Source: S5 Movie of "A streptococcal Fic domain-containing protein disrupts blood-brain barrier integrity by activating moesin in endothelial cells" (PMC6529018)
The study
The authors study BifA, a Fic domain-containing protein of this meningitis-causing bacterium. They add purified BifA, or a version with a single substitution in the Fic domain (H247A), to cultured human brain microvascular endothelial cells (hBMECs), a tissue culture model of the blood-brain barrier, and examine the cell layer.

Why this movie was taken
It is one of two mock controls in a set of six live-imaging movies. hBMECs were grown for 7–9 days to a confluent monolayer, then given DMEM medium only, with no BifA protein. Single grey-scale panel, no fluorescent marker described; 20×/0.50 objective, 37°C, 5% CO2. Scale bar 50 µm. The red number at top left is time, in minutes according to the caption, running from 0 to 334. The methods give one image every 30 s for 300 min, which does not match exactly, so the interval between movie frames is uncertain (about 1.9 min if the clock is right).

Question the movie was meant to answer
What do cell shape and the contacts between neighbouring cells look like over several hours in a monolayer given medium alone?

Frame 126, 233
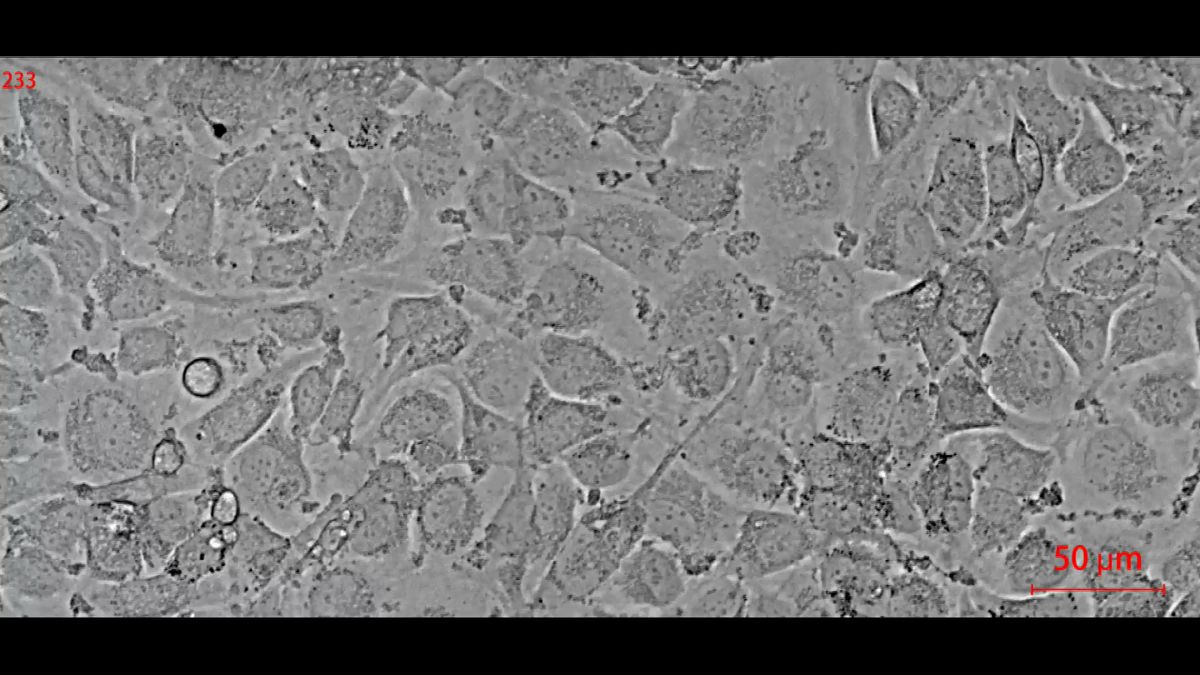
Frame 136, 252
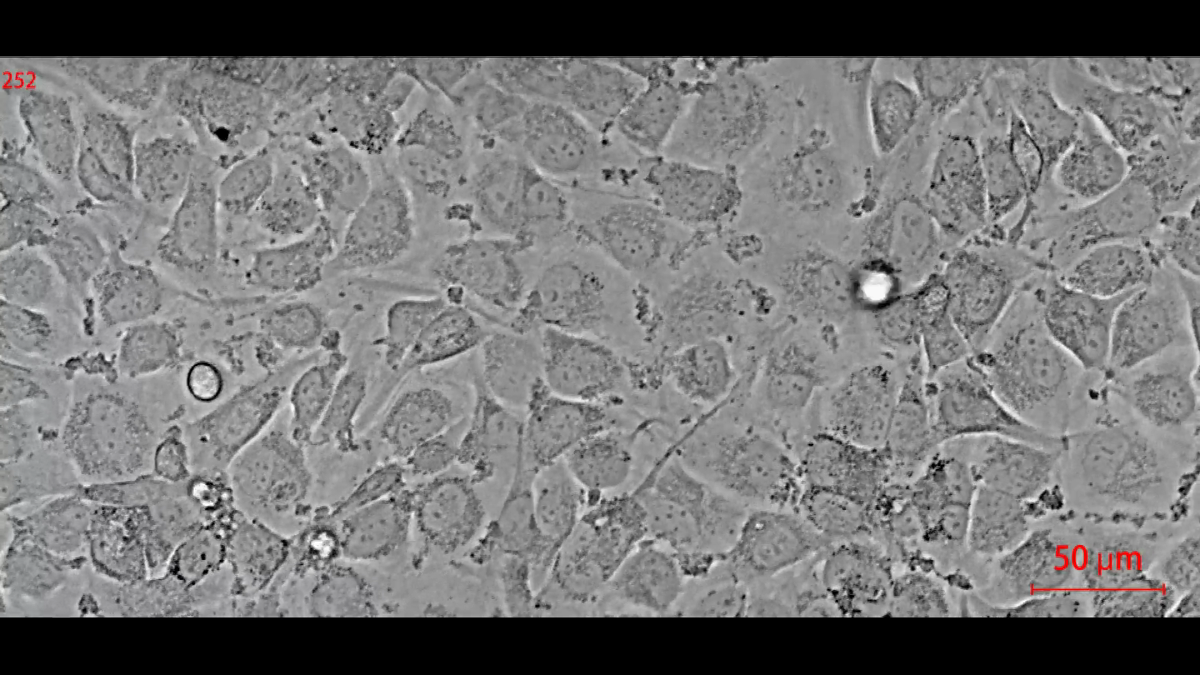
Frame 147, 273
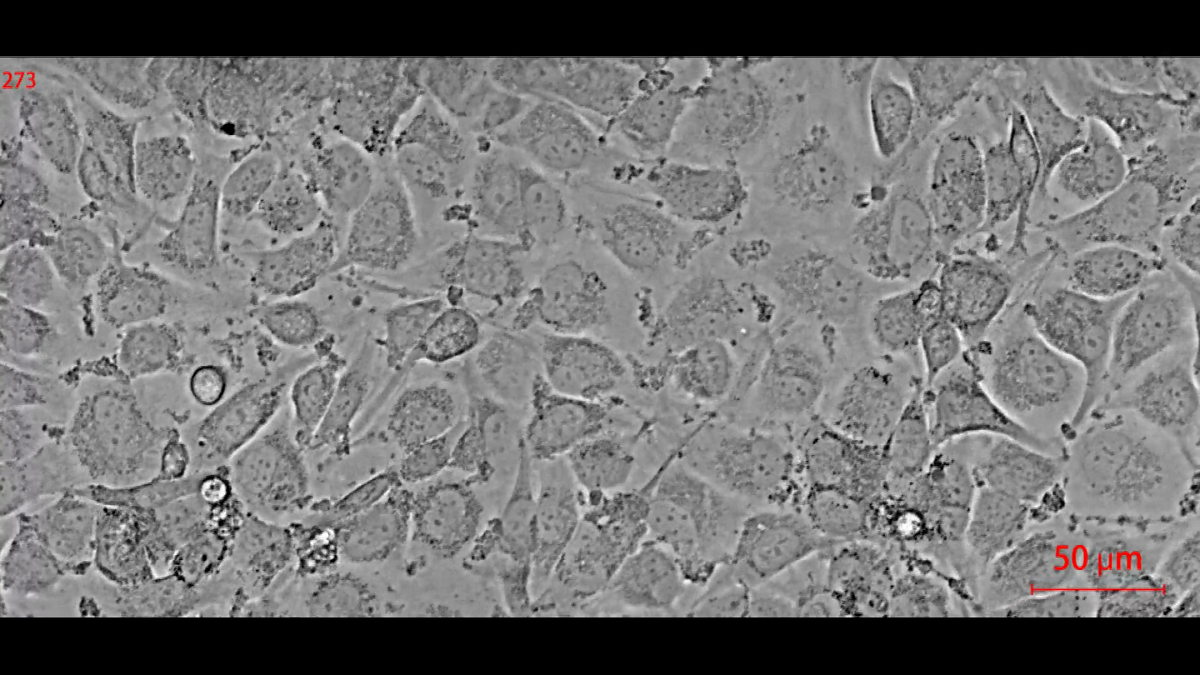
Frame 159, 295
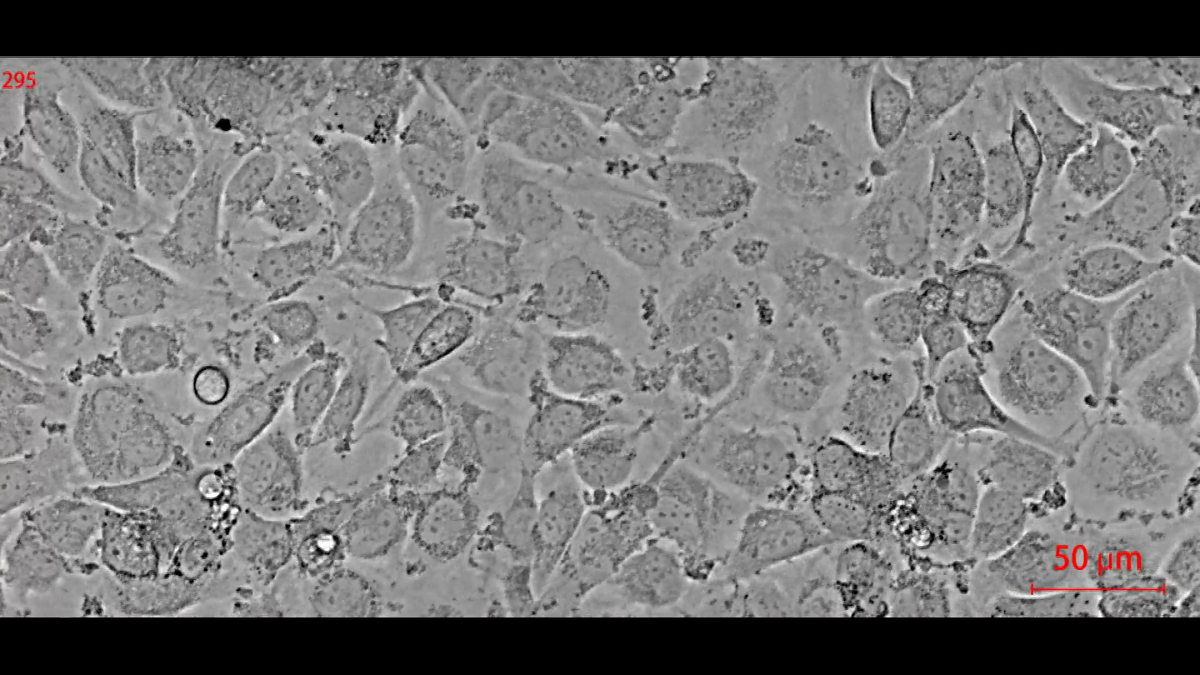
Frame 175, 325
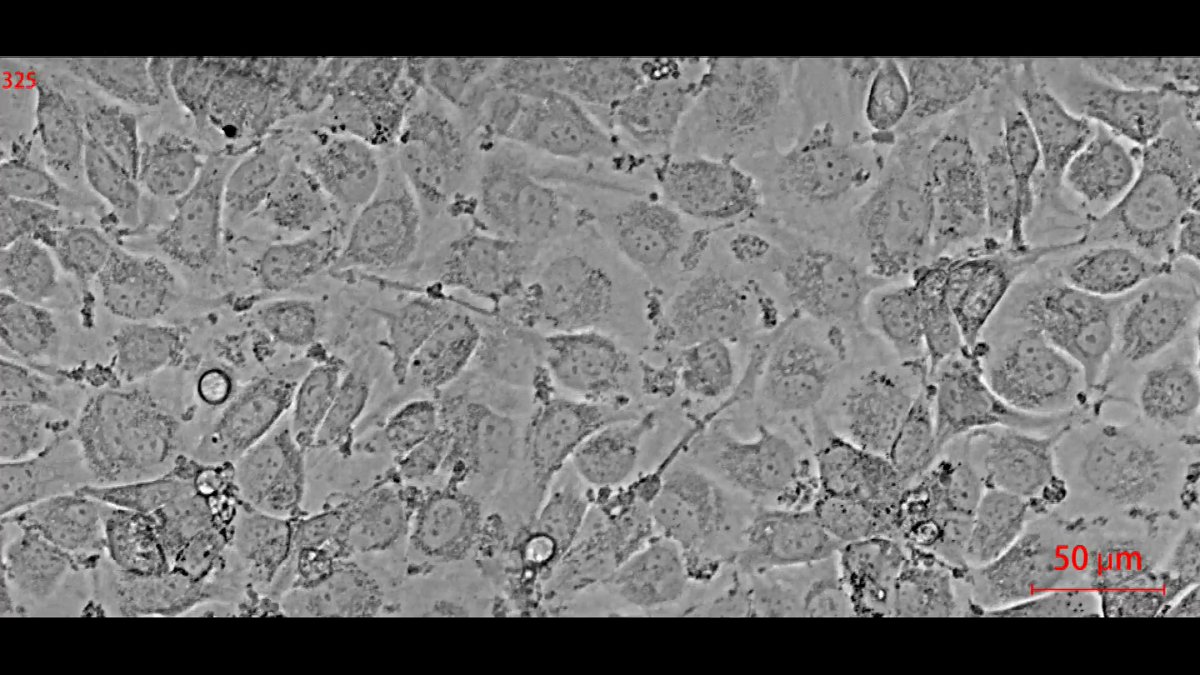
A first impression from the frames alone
Probable cell deaths in medium alone cluster late and mostly along the lower sheet. Frames: no clear bead fragmentation is described or visible in the sampled frames before about clock 226. After that, beads or blebbing spheres appear at several separate sites: two lower-left masses, one lower-right, one low in the sheet and one near the left edge. Known: endothelial cells can die under serum withdrawal, prolonged light exposure or anoikis. Inference: the control may be accumulating stress, or dying cells may sensitise neighbours. Late rounding or death in the BifA movies would then share this background, so the timing matters for the comparison. With so few events, clustering in time and space could be chance.

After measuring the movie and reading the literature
Untreated control cells die, mostly late in filming
In the two untreated control films of a brain blood-vessel cell layer, 14 cells were seen to bubble, round up and break into bright beads as if dying, and 12 of the 14 did so in the second half of about five and a half hours of filming.

First, what could not be tested: there is no death marker, no serum-containing or low-light control, and scoring was by eye and unblinded. The cause and the mode of death are therefore open.

What is seen holds up. In the medium-alone movie S5, 5 cells that were flat and in place abruptly bleb or bead. Two lower-left cells begin at frame 124, a lower-right one at about 137-138, a low-middle one at 172-173, and one near the left edge at 179. Four of the five are followed to a bright rounded or beaded body; the last has only two frames. The low-middle cell takes about three frames, roughly six minutes, and lower-left remnants are still in place at frame 160. Floaters last about one frame, so they do not explain these events. Bleb, round up, break into beads is the classic look of apoptosis (established knowledge). A bright pair at frames 112-116 is instead a cell division with respreading daughters.

Late timing repeats in the second mock, S6, but less strongly: about 9 events from frame 73 to 161, 7 after frame 90 (p=0.04). Pooled, 12 of 14 fall in the second half (p=0.002, post hoc). At least two similar late events occur in S4, the inactive mutant; S3 is a crop of S4. Against this, early frames were searched less densely, the automated detector found only 1 of about 9 events in S6, the whole-field brightness count does not follow the deaths, and one omitted S6 body could be early. Debris at frame 1 shows that death preceded filming.

The lower-edge clustering does not repeat: S6 events lie at 24-96% of field height. It is best treated as chance or a local patch. Sensitisation of neighbours rests on one pair about 46 um apart, with chance odds near 4%; the granular cell between them survives.

The best explanation is ordinary background death in these two control fields, becoming more frequent after about two hours. Medium change, light and culture age cannot be separated.

The source paper, the only one opened, reports no detectable change for the mutant relative to mock over three hours, and Fig 3B shows mock only as small crops at 0 and 180 min. In the passages read it does not mention control death. Its frank BifA gaps, by about 120 min, precede all 14 counted events, so its main claim is not undercut. Endothelial apoptosis after serum withdrawal is already described (PMC5520733, search opening only). This is a useful caveat for late rounding or death in the BifA movies, of modest interest.

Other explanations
1. Constant-rate death, late bias from chance plus post hoc, uneven searching: ~20%. For: n=14, unblinded, debris at frame 1, insensitive detector. Against: 12 of 14 late, both mocks in the same direction.
2. Neighbour sensitisation or shared local trigger, as a contributor: ~7%. For: one S5 pair starting within two frames ~46 um apart; one S6 cell (~141) dying beside an existing round body. Against: the granular cell between the S5 pair survives; chance of about 4% for such a pair in the late window; simultaneous onset does not fit one corpse triggering the other; lower-edge cluster absent in S6 (height fractions 0.24-0.96).
3. Settled debris, floaters or focus artefact for the five S5 events: <3%. Each arises from a cell visible in place beforehand.
4. Division mistaken for death: not for the five S5 events (no plate, no respreading daughters); it does explain frames 112-116.

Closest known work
Opened: PMC6529018 (source; passages and Fig 3). Same movies; no report of control death found. What is left as new is only a count and timing of events in its two mock movies.
Not opened, search openings only: PMC5520733, serum withdrawal induces caspase-dependent apoptosis in endothelial cells: same kind of outcome, but a miRNA-101-3p/Bim study, and serum loss is not established here. PMC10948145, detecting apoptosis in live-cell movies: same event type, different aim. PMC11308913, apoptosis-induced ERK waves in MCF10A epithelium: neighbour signalling, not contagious death. No opened paper other than the source was compared, and only three searches were made.

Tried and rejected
Floaters as the cause (frames 112-114, 178: about one frame each). The frame 112-116 bright pair as an early death (division). Granular cell at 167 as a sixth death (gradual). Whole-field bright-pixel count as a death clock: it peaks at frames ~25-40 from halos and contrast, before any death, so it does not support the timing and was not usable. Step-detector on S6: 1 of about 9 found, so S6 was scored by eye. S5 as crop of S6 and S1 as crop of S2: no good match at the scales tested (best tiles 0.18 and 0.14, against 0.96 for S3/S4). First stack-loading run gave no output. BifA movies contain bright rounded bodies but were not scored, so no mock-versus-BifA rate is claimed. Two S6 bright bodies (right edge; lower right at ~104-112) were left out as uncertain; the latter would be late, the former could be as early as frame 60.

